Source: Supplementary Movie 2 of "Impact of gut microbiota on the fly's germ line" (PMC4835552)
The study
The authors remove the extracellular gut bacteria from flies by dechorionating and sterilising eggs, let these grow up on sterile food, and examine the adults' ovaries and the embryos they lay.

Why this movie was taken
It compares early development of embryos from two kinds of parents. Top (green, 'Control'): an embryo of flies with intact gut bacteria. Bottom (cyan, 'Dechor.'): an embryo of bacteria-depleted flies. Both carry His2Av-mRFP1, a tagged histone that marks nuclei and chromosomes; green and cyan are only display colours. Frames are maximum-intensity projections from a confocal microscope (20x objective, 25 °C). Each embryo is aligned so that time zero is the start of nuclear division cycle 11; the movie runs to cellularization in cycle 14. The clock reads 00:00 to 01:29, apparently hours:minutes, and the caption gives one image every 30 s (the general methods say about 2.5 min). Bars and text drawn over the images are the authors' annotations. No scale bar.

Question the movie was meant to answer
How do the timing and course of nuclear divisions before cellularization compare between embryos of parents with and without gut bacteria?

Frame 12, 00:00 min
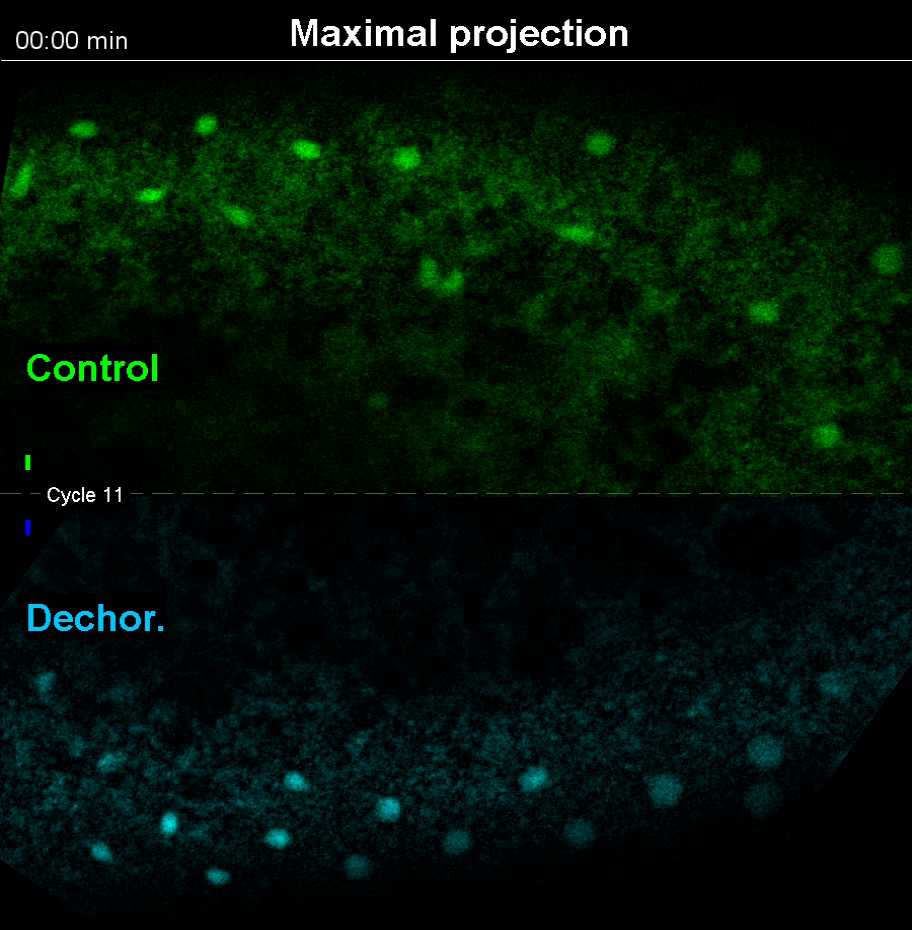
These are two syncytial Drosophila embryos, in which nuclei share one cytoplasm and divide without cytokinesis. From other work, maternally loaded proteins and RNAs run these rapid cycles, which alternate S phase and mitosis. Cycles 10 to 13 take place beneath the plasma membrane and lengthen progressively as maternal factors are titrated, checkpoint activity rises and zygotic transcription begins, until the long interphase of cycle 14 lets membrane grow down between the nuclei. Because the mother supplies this machinery, the experiment asks whether loss of her gut bacteria alters the division clock or the fidelity of division in her offspring.

Both embryos hold few, widely spaced nuclei in the peripheral cytoplasm, as expected this early. His2Av also forms a grainy cytoplasmic haze, probably the maternal histone stock not yet taken into chromatin. The nuclei are not all in the same phase: toward one end of each embryo His2Av is compact and bright, in places bar-like, indicating condensed chromosomes, whereas toward the other end nuclei are rounder, larger and dimmer, more like interphase. This gradient suggests a mitotic wave, though one frame cannot give its direction. One close control pair may be separating daughter chromosome sets. The alignment sets both clocks to zero, so no timing difference can be read yet.

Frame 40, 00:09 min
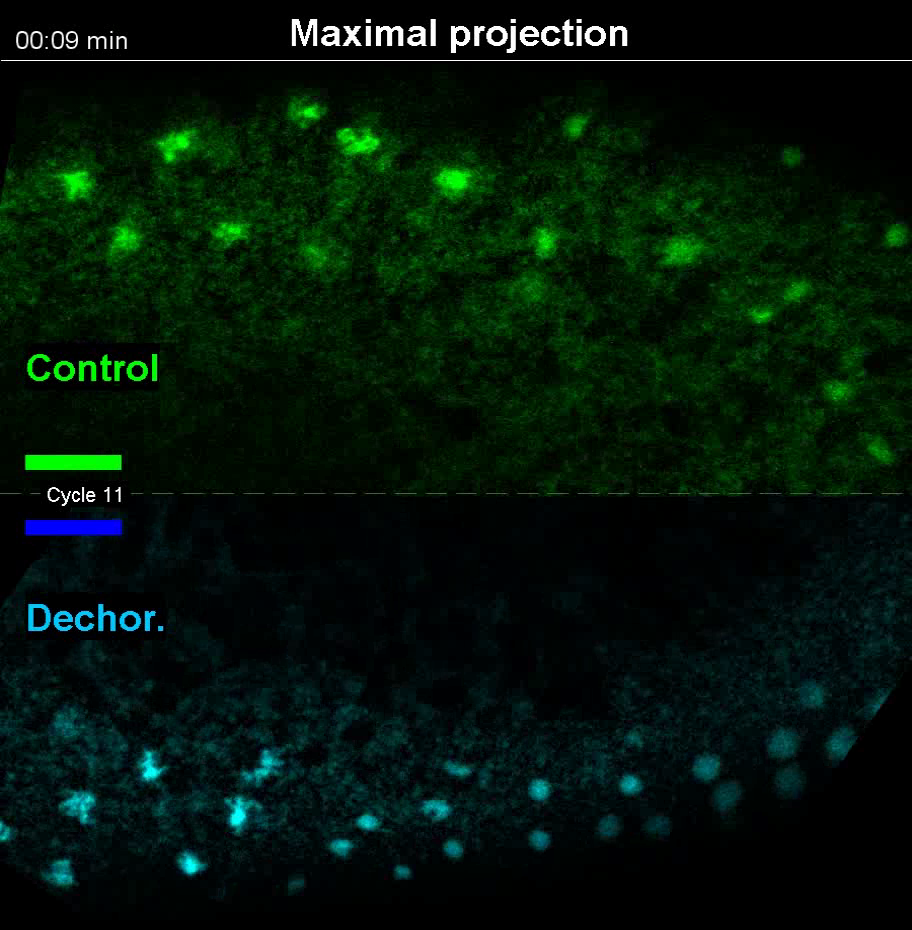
Both embryos carry a mitotic wave through the shared cytoplasm, and its direction is now clear: the tapering end, probably a pole, leads. The earlier compact nuclei at the lagging end were therefore finishing mitosis 10, not entering a new division; they rounded up and swelled within about 4 minutes, as expected while nuclei reform, import protein and replicate DNA. His2Av there has now gathered into bright, irregular clumps, marking chromosome condensation. The wave probably reflects Cdk1 activation spreading between neighbours, or a phase gradient left by earlier cycles.

In the bacteria-depleted embryo's leading end, chromosomes condensed, separated by about 4 minutes, and re-formed more numerous, round daughter nuclei by 9: nearly a full cycle, and entry into cycle 12 ahead of the "Cycle 11" label. Control chromosomes nearest the pole separate by about 5 to 5.5 minutes, only a minute or so later. More compact nuclei and close pairs remain in view there at 9 minutes, partly because the nuclear layer drifts toward the pole and carries the earliest daughters out of the field. The lagging ends look similar, so neither a faster clock nor a steeper wave is shown yet.

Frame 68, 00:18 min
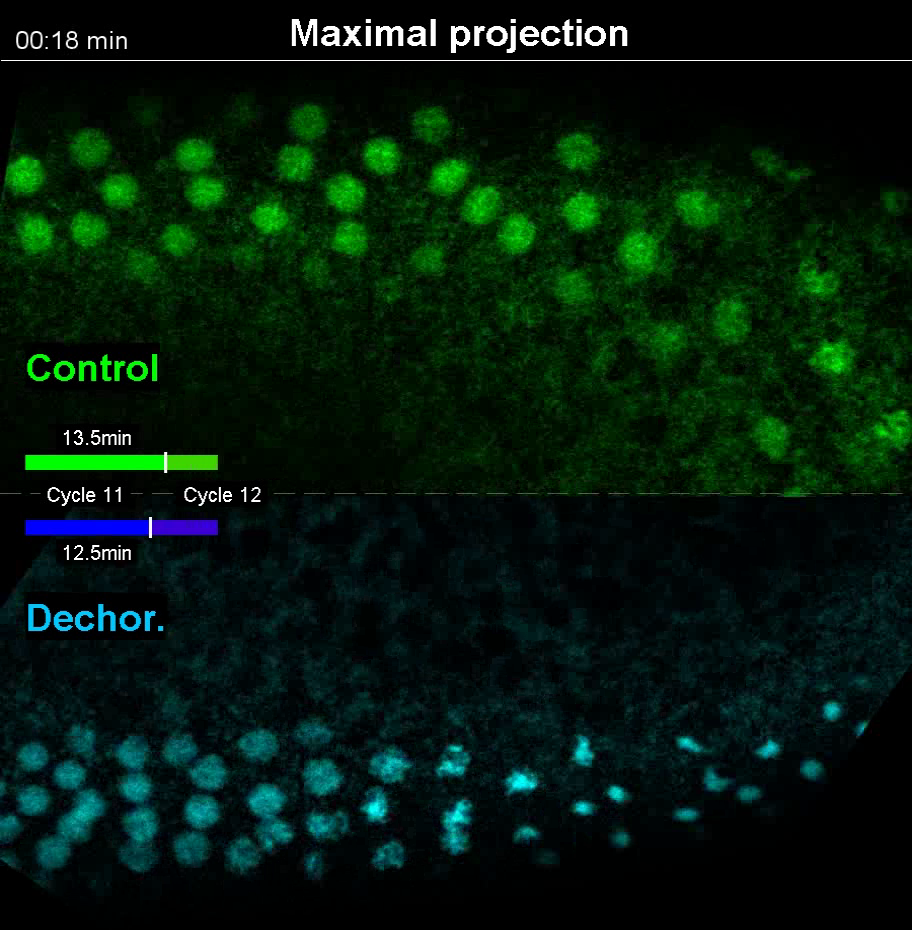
Both embryos finished mitosis 11 at their lagging ends and entered interphase 12 there. Chromosomes compacted, sister sets separated at about 12 minutes, and by 15 a denser population of daughter nuclei had swollen into round, evenly labelled spheres as they re-formed and presumably began replication. The His2Av haze thinned around these nuclei but persists near the control's condensing leading end, probably because new nuclei import free histone that spreads into the cytoplasm during mitosis.

The next wave has already begun in both. The bacteria-depleted embryo's leading chromosomes start separating at about 15 to 16 minutes, and it now lines up a whole mitosis 12 along its length: interphase nuclei, clumped chromatin, compact plates, separating sets, then small round daughters at the leading end. Control chromosomes nearest the pole also narrowed into bar-like plates by about 16 minutes, but the nuclear layer then moved poleward and carried them out of view; those left in the field are only clumped. The leading ends therefore differ by perhaps a minute or two, and the visible contrast cannot show a steeper wave. The authors' cycle 11 times, 12.5 versus 13.5 minutes (control), differ by less than the phase spread within either embryo, so one pair cannot establish a faster clock.

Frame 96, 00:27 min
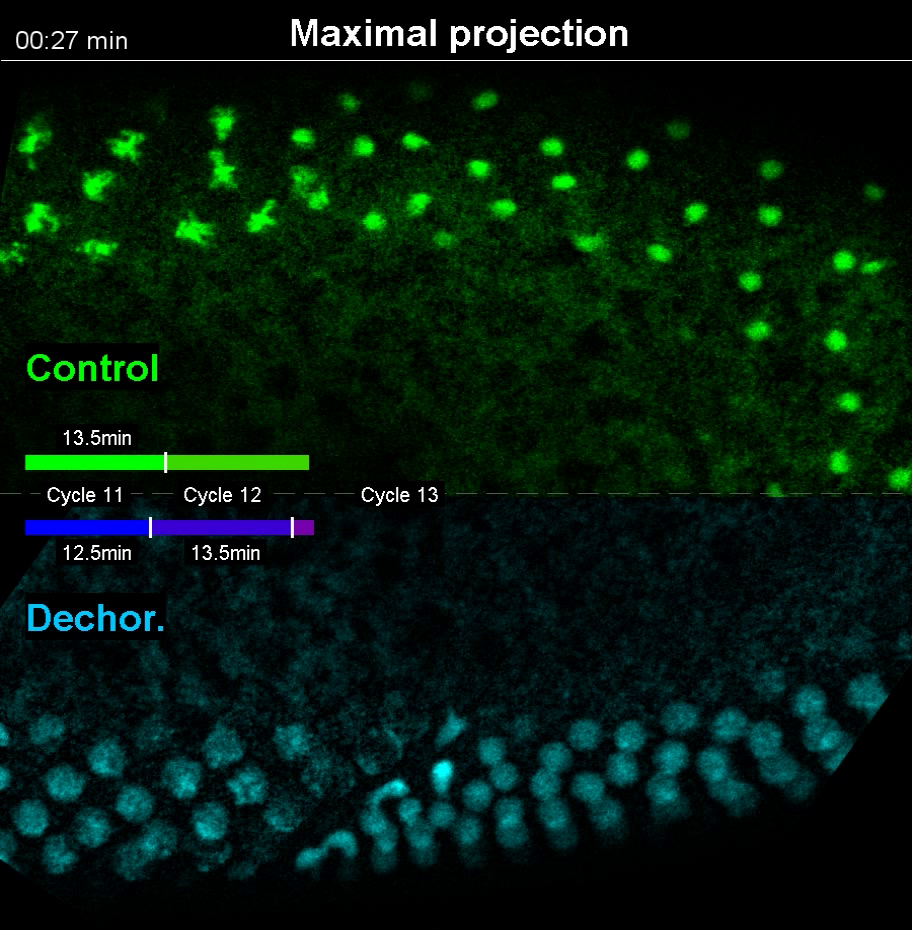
The bacteria-depleted embryo's mitotic wave now stalls partway and leaves faulty divisions. Its leading half completes mitosis 12, and the daughters re-form as small, crowded, round nuclei. The lagging half stays sparse, with larger, grainy nuclei and no plates or separating sets: these are still in cycle 12, delayed or arrested. Nuclei just behind the front had already clumped their chromatin by about 21 minutes, but instead of aligning they become large, dim and hollow-looking by 24, so condensation there probably reverses. Next to them, chromosomes that had compacted stretch and curve from about 23 minutes and persist to 27 without resolving into daughters. This suggests sisters that failed to separate, perhaps from unfinished replication or a spindle defect; overlap in projection less plausibly explains their persistence.

The control's main field progresses through the wave: its lagging end goes from even interphase chromatin at 20 minutes to compact chromosomes by 25, while farther along sets separate from about 25. It also has a phase jump, though. Between 22 and 25 minutes a group of evenly labelled, round interphase nuclei drifts in from the pole, beyond a narrow gap, while its neighbours are still in prometaphase. Those polar nuclei had evidently finished mitosis 12 several minutes earlier.

A sharp break in phase is therefore not confined to the depleted embryo, but only there has the lagging side failed to follow. The "Cycle 13" label fits only that embryo's leading half.

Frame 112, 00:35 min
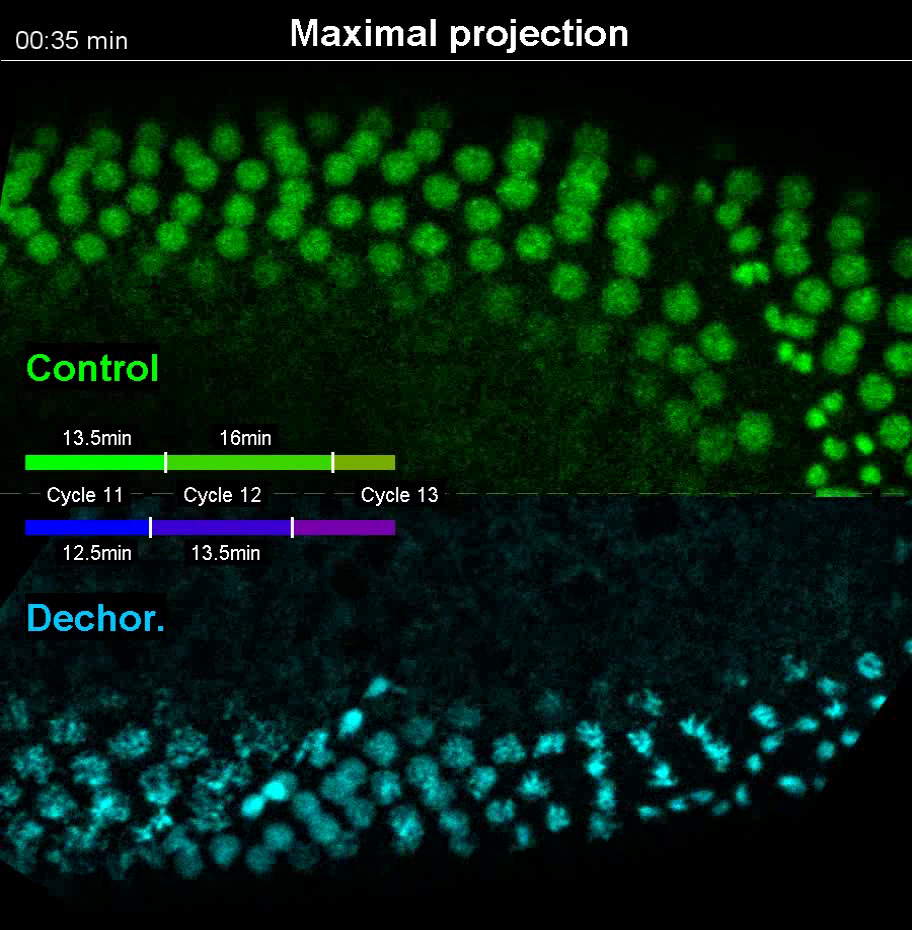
The control's main field completes mitosis 12, whereas the bacteria-depleted embryo splits into two poorly coordinated domains. In the control's lagging end, irregular chromosome masses resolve into separated sets by 28 to 29 minutes, then swell into a dense field of evenly labelled interphase 13 nuclei. As this layer shifts away from the leading pole, large round interphase nuclei beyond a gap come back into view, probably the polar group that had already divided. Small, bright, often paired nuclei line the seam between this group and the main field. They are probably faulty daughters of nuclei caught where the phase jumps, much like the stretched chromatin at the depleted embryo's boundary; pole cells are possible but less likely, because ordinary large nuclei lie on the polar side too.

The depleted embryo's leading half is already in mitosis 13: chromatin clumps from about 31 minutes and forms compact plates by 35, grading back to round nuclei near the boundary. These nuclei have spent roughly 13 minutes re-formed and round, so their lead reflects an earlier start rather than an obviously cut-short interphase. The lagging nuclei also condense into coarse clumps but form no plates, so they are delayed rather than fully arrested. Between the domains, the stretched chromatin rounds into dense masses without yielding normal daughters, strengthening the case for failed division.

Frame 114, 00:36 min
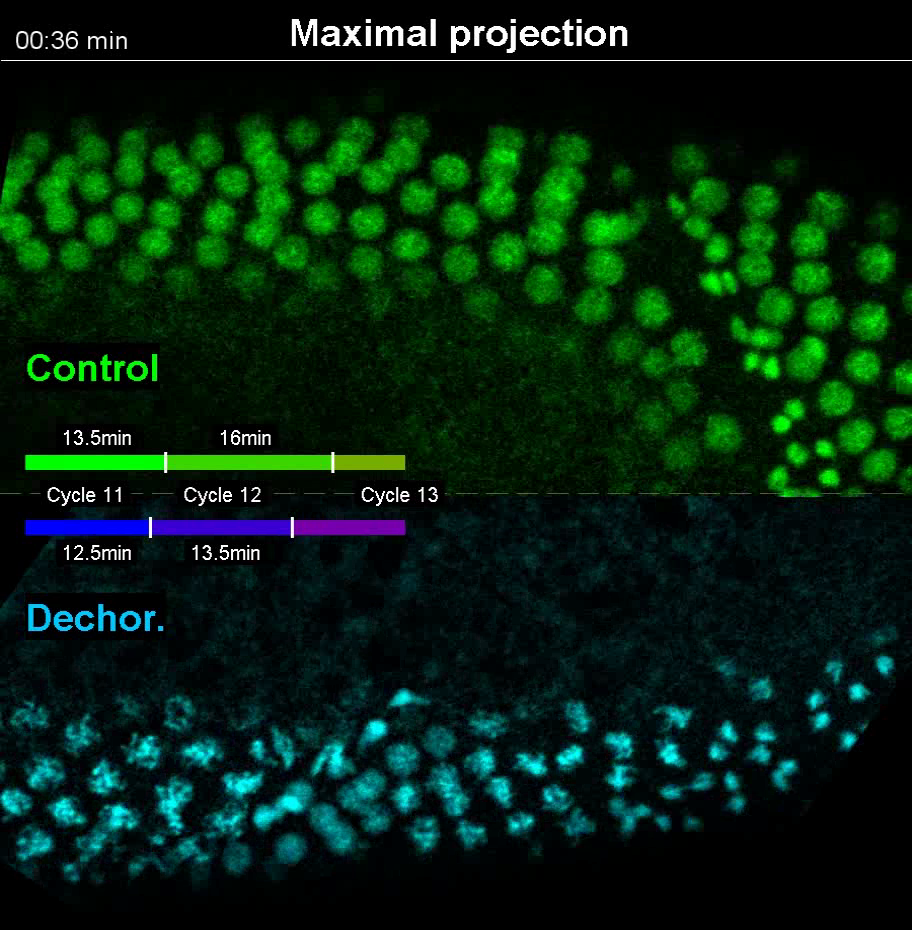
The bacteria-depleted embryo now has both domains advancing into mitosis, separated by a shrinking belt of interphase nuclei. In the leading half, nuclei toward the boundary change from round to clumped or compact, and the small masses nearest the leading end increasingly lie in short pairs, suggesting that sister chromosomes there are beginning to separate. In the lagging half, the loose clumps tighten into distinct, irregular chromosome masses with clearer gaps between them, as in prometaphase. Cdk1 activity is therefore probably rising there too, about a cycle behind. The smooth nuclei between them are probably the youngest daughters, still replicating. The stretched chromatin beside them remains bright and unresolved.

Control nuclei stay round and evenly labelled on both sides of the seam, consistent with interphase 13. The small, bright paired nuclei along it barely change while their neighbours swell, which fits daughters that re-formed badly better than pole cells or normal daughters still catching up.

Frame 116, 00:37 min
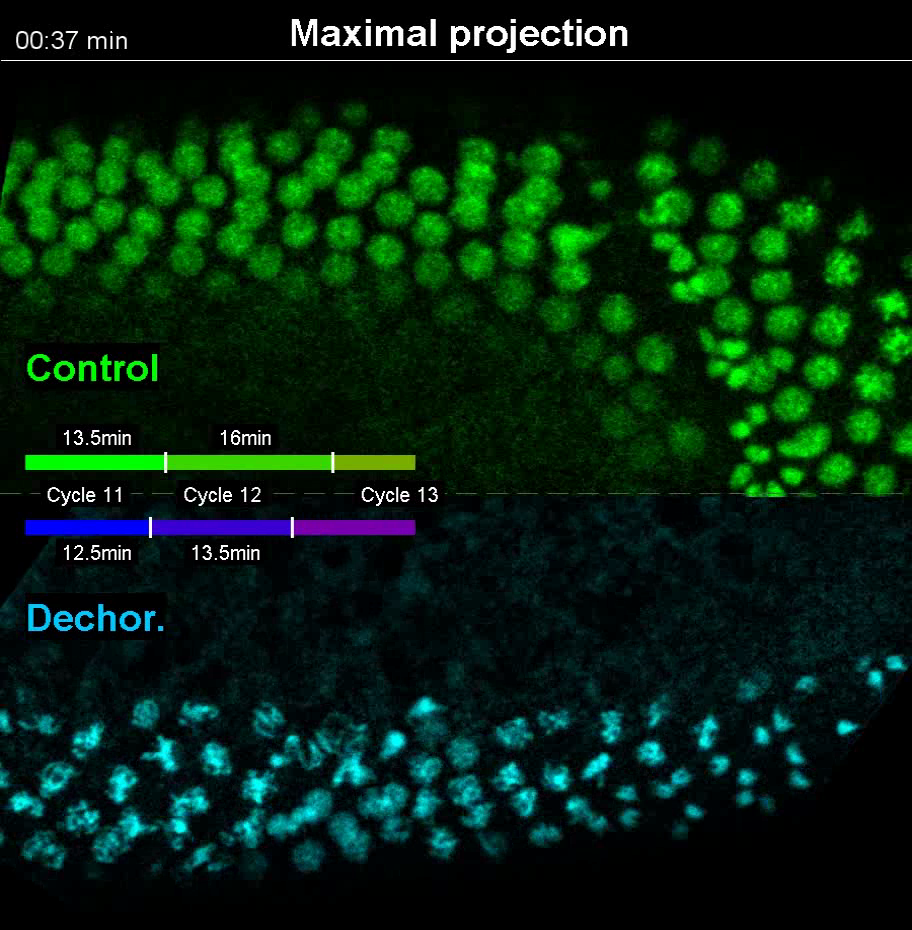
The control embryo's next mitotic wave has reached the polar nuclei beyond the small bright pairs. Their even His2Av breaks into grains, and those nearest the leading end become star-shaped, probably prophase to prometaphase of mitosis 13. Nuclei at the lagging end stay smooth, so the polar group that finished mitosis 12 early also leads this mitosis, though several minutes after the depleted embryo's leading half. The small nuclei along the seam barely swell, and tailed or curved chromatin lies among them. This supports defective daughters, so abnormal boundary nuclei are probably not confined to the depleted embryo.

In the depleted embryo, chromatin condenses further into the interphase belt. Lagging chromosomes still form no convincing plates, though a few look ring-like. The whole layer slides toward the leading pole, the lagging chromosomes less far than the boundary and the nuclei beyond it, so this movement spreads nuclei apart rather than crowding them. It probably follows the mitosis in progress.

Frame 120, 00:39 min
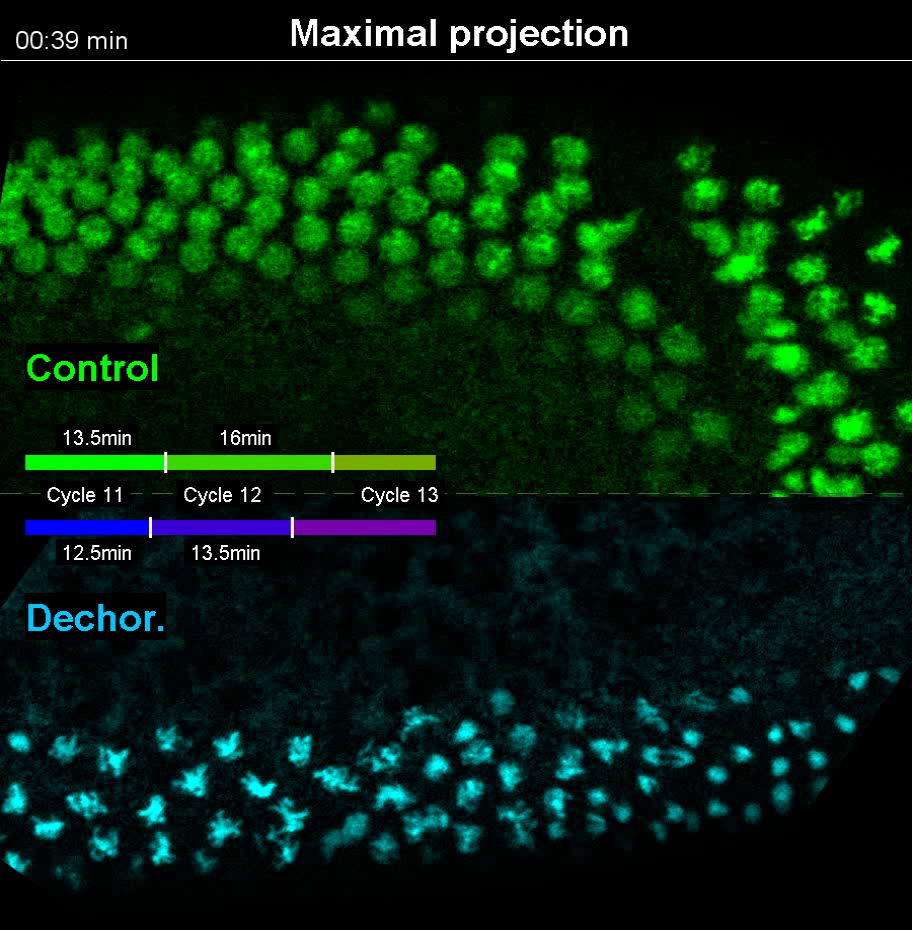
The bacteria-depleted embryo is completing mitosis 13 at its leading end while its lagging half moves deeper into its delayed mitosis. The small masses near the leading pole round up and space out, probably as daughters re-form for cycle 14; closer to the boundary a pair is still separating. Almost all of the interphase belt has now condensed, though one smooth, elongated chromatin body remains. The lagging chromosomes compact from open clumps into bright, branched or bent masses, but show no clear separation. They may be aligning slowly or have defective spindles.

In the control, the mitosis 13 wave spreads away from the leading pole: more nuclei become grainy, and the foremost tighten toward plates. The lagging field stays in interphase. The small, bright nuclei shift toward the pole farther than this field and crowd against larger neighbours, so their apparent merging is probably overlap in projection rather than fusion. Their identity remains unresolved, and the flow suggests that nuclear crowding is not unique to the depleted embryo.

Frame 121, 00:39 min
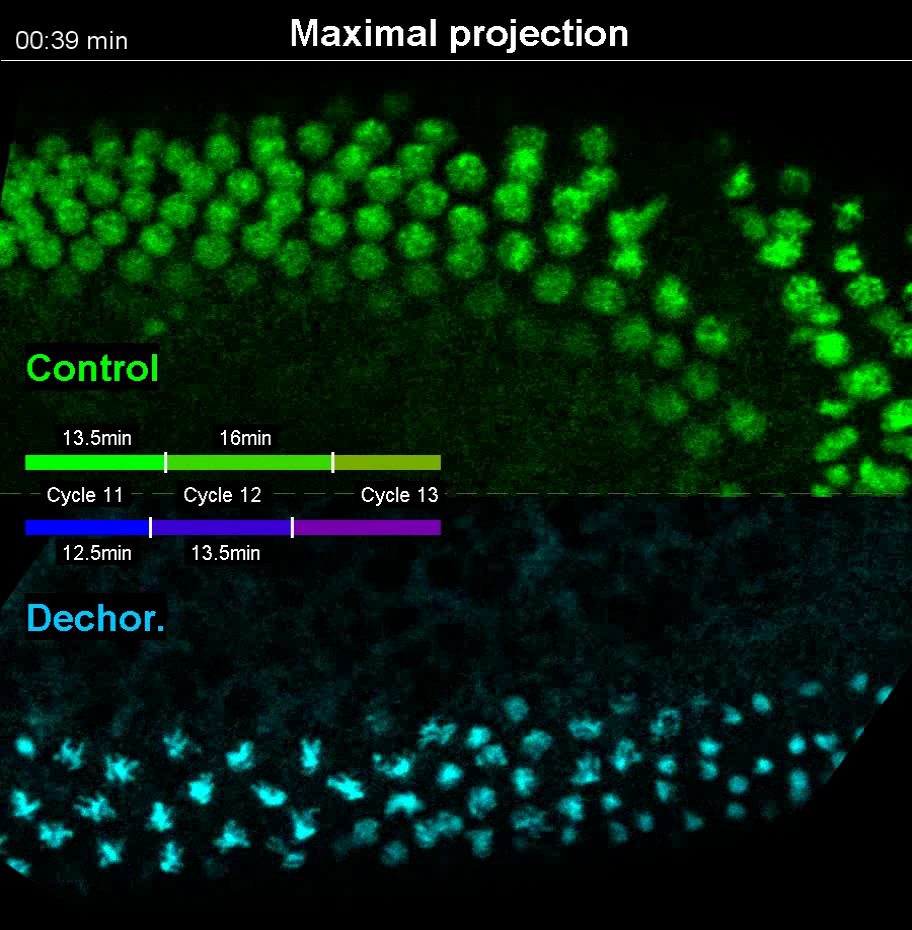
The control's nuclear layer is being carried toward the leading pole as its mitosis 13 wave advances. The shift grows steadily from the lagging end to the pole, so neighbours spread apart along the embryo. Having earlier moved the other way, this layer is probably recoiling, much as nuclei do after mitotic waves in other work. Chromatin condenses on the polar side, where one grainy nucleus tightens to a compact mass, and a few nuclei on the lagging side of the gap turn coarser. The small bright nuclei and the tailed chromatin body travel with the layer but stay smooth, which suggests they are out of phase or damaged.

In the bacteria-depleted embryo, a pair near the leading end that still looked joined now appears as two masses, consistent with completed anaphase. A ring-like nucleus beside it probably remains in prometaphase. Lagging chromosomes compact slightly without separating, so their delay continues.

